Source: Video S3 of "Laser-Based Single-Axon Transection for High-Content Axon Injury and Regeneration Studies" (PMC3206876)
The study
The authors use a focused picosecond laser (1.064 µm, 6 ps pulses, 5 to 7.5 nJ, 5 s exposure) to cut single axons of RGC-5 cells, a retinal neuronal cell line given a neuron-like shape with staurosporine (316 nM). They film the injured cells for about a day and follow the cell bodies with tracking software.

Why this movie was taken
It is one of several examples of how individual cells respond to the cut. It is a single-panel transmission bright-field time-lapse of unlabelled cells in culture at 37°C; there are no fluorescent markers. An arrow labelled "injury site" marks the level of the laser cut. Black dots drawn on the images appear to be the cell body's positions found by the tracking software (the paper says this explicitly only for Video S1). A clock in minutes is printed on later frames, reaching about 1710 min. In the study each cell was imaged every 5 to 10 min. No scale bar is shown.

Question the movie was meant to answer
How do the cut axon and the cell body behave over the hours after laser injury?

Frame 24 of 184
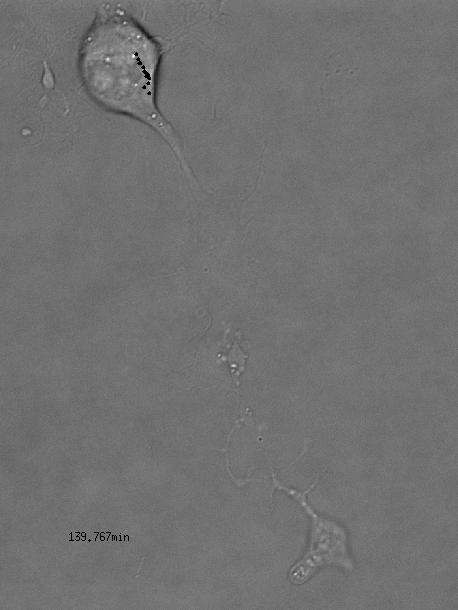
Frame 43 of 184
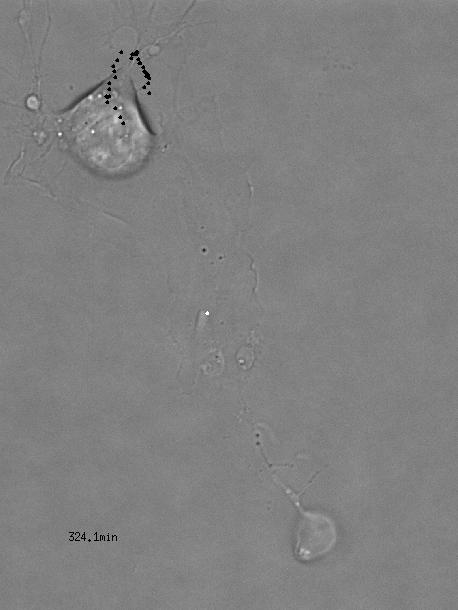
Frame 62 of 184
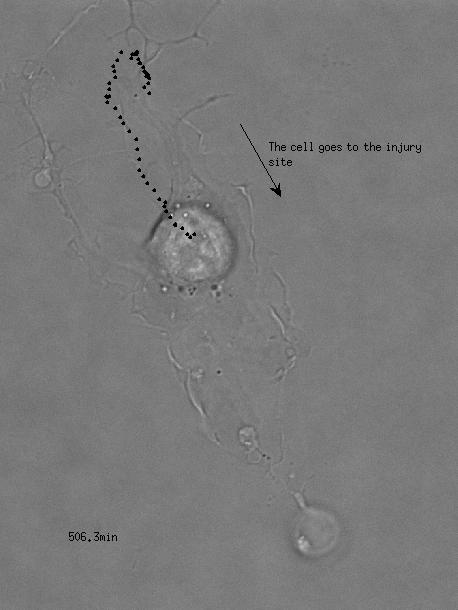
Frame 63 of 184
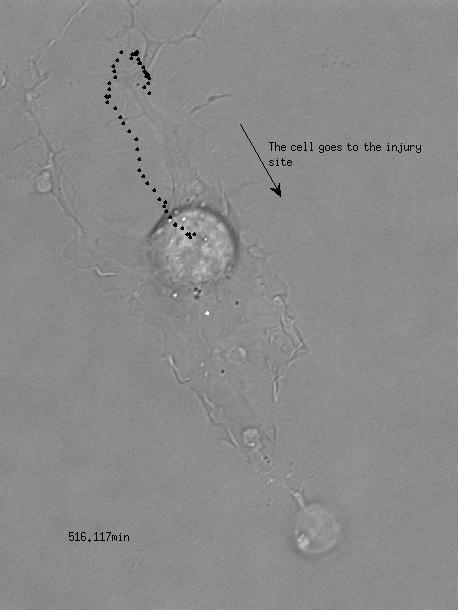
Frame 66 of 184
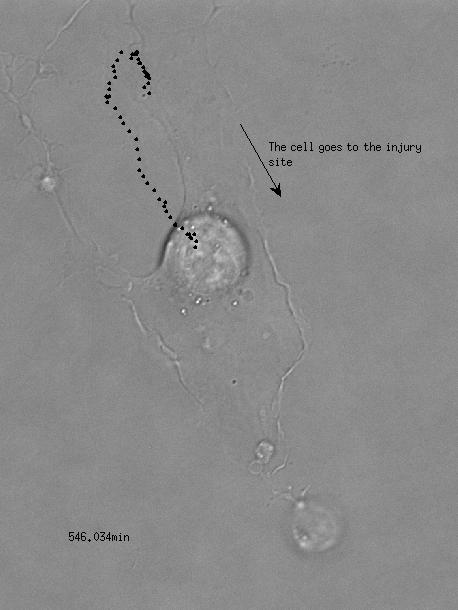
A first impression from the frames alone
Soma reverses and crawls toward its own lesion before its stump is lost. Seen: the soma first shifts away from the cut, turns at about 200-225 min, and is moving toward the lesion while a tapered stump is still present (frames 32-37). It then covers more than a soma diameter behind thin, ruffling margins. Established: axotomy releases tension and usually retracts the stump; whole-soma migration toward a cut is not an expected default. Inference: the soma may be attracted to debris or the terminal, freed by lost axonal tension, or following adhesive remnants of its old axon. The reversal and its delay of about 3.5 h are not explained by the background.

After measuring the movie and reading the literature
Cut cell backs away, then crawls toward wound
In one filmed cell of five, a nerve-like cell whose axon was cut by laser drifted away for about three hours, then turned and crawled to the wound; the approach was already labelled and counted by the original authors, and its cause is untested.

What could not be tested comes first: there is no uncut movie, no cell without a distal fragment and no readout of force or signals. So the cause of the turn is unknown, and the first reader's inferences (attraction, lost tension, adhesive remnants) stay open.

The observation itself is real in one cell. By hand-read centres the soma moved from 182 px from the cut beforehand to 221 px just after and 278 px at frames 26-29, then back to 78 px at frame 62 and 38 px at frame 74. The authors' printed dots agree: furthest at frame 30, closest, 26 px, at frame 103. Texture tracking gives the same direction but lags (69 px at frame 74). The turn falls at about 160-200 min, a little earlier than first reported. Part of the first retreat step may be frame shift. Drift of the distal terminal is small and opposite to the advance.

The stump was visible to frame 38 and gone by frame 40. The turn preceded its loss, but only 19-36 px of about 240 px of approach did, depending on method. That early path also ran off the axon line.

Other movies limit the claim. One of four others, S2, approaches its cut; none of four shows retreat followed by reversal. S1 and S4 do not come close. S5 retreats roughly and dies. An early retreat is therefore seen in about 2 of 5, which weakens tension release as a general account; I lowered it to about 45%. Attraction (25%), adhesive or distal remnants (20%) and chance direction (10%) remain. Remnants and cut lie on one line, so the movie cannot separate them. Against lasting attraction, the dots recede to 80 px by frame 144.

The approach is already in the source paper. Its text says this soma moved to the injury site, its movie caption says so, and Fig 6 plots such approach for the cell groups, with a median near 0.4 of starting distance in regenerating cells. I also opened Figs 3 and 4 and File S1, but not Figs 1, 2, 5, 7 or S1, whose captions do not point to this cell. The nearest paper opened is the source itself; PC12 scraping work is further off, and Wu and colleagues could not be opened. What is left as new is a detail of timing in one cell: it backed away first, and turned before its stump was lost. That deserves low interest.

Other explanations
Attraction to substances released at the cut (authors' account, about 25%). For: dots end 26 px from the site; S2 approaches; Fig 6 group effect. Against: no gradient measured; S1 and S4 do not approach; about 3 h delay; the soma recedes again after about f108.
Adhesive track, debris or surviving distal terminal (about 20%). For: remnants persist and the sheet reaches them. Against: lies on the same line as the cut, so inseparable here; the first part of the return is off that line.
Chance direction of a motile cell (about 10%). For: n = 1, and 3 of 4 other cut cells did not approach. Against: advance of about 86-98 nm/min exceeds the control mean of about 30, but that speaks to speed, not direction.
Drift or tracker artefact as the cause: rejected, though the tracker offset distorts the timing.

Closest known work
PMC3206876 (source, opened and read): nearest. Same cell, same approach, group statistics. Left over: only the retreat and timing of reversal in one cell.
PMC3335126 (opened, passages only): PC12 populations migrate and regrow neurites after scraping; no single-axon cut, no retreat-reversal in the passages read.
PMC3981697 (opened, passages only): near-infrared light repels growth cones; different stimulus.
PMC3262420 (Wu et al, tried, not in the open collection): lesion-directed growth cones, known only through the source's description and a reference list.
PMC7490296 (abstract only): forces in neuronal migration, no axotomy mentioned there.

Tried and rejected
Soma segmentation and disk tracking missed the soma when overlaid, so were not used. Texture tracking kept the direction but lagged by up to about 38 px at f74. Speck-based drift correction was dropped for poor match. The a check distances for S1 and S4 used wrong sites because the arrow slides between frames 1 and 10; sites were re-read and distances re-worked by hand. This cell's advance exceeds the group A median of about 36 nm/min in Fig 4B and matches its outlier near 86; averaging differs, so it is not a clean comparison. Nine searches found no closer case.

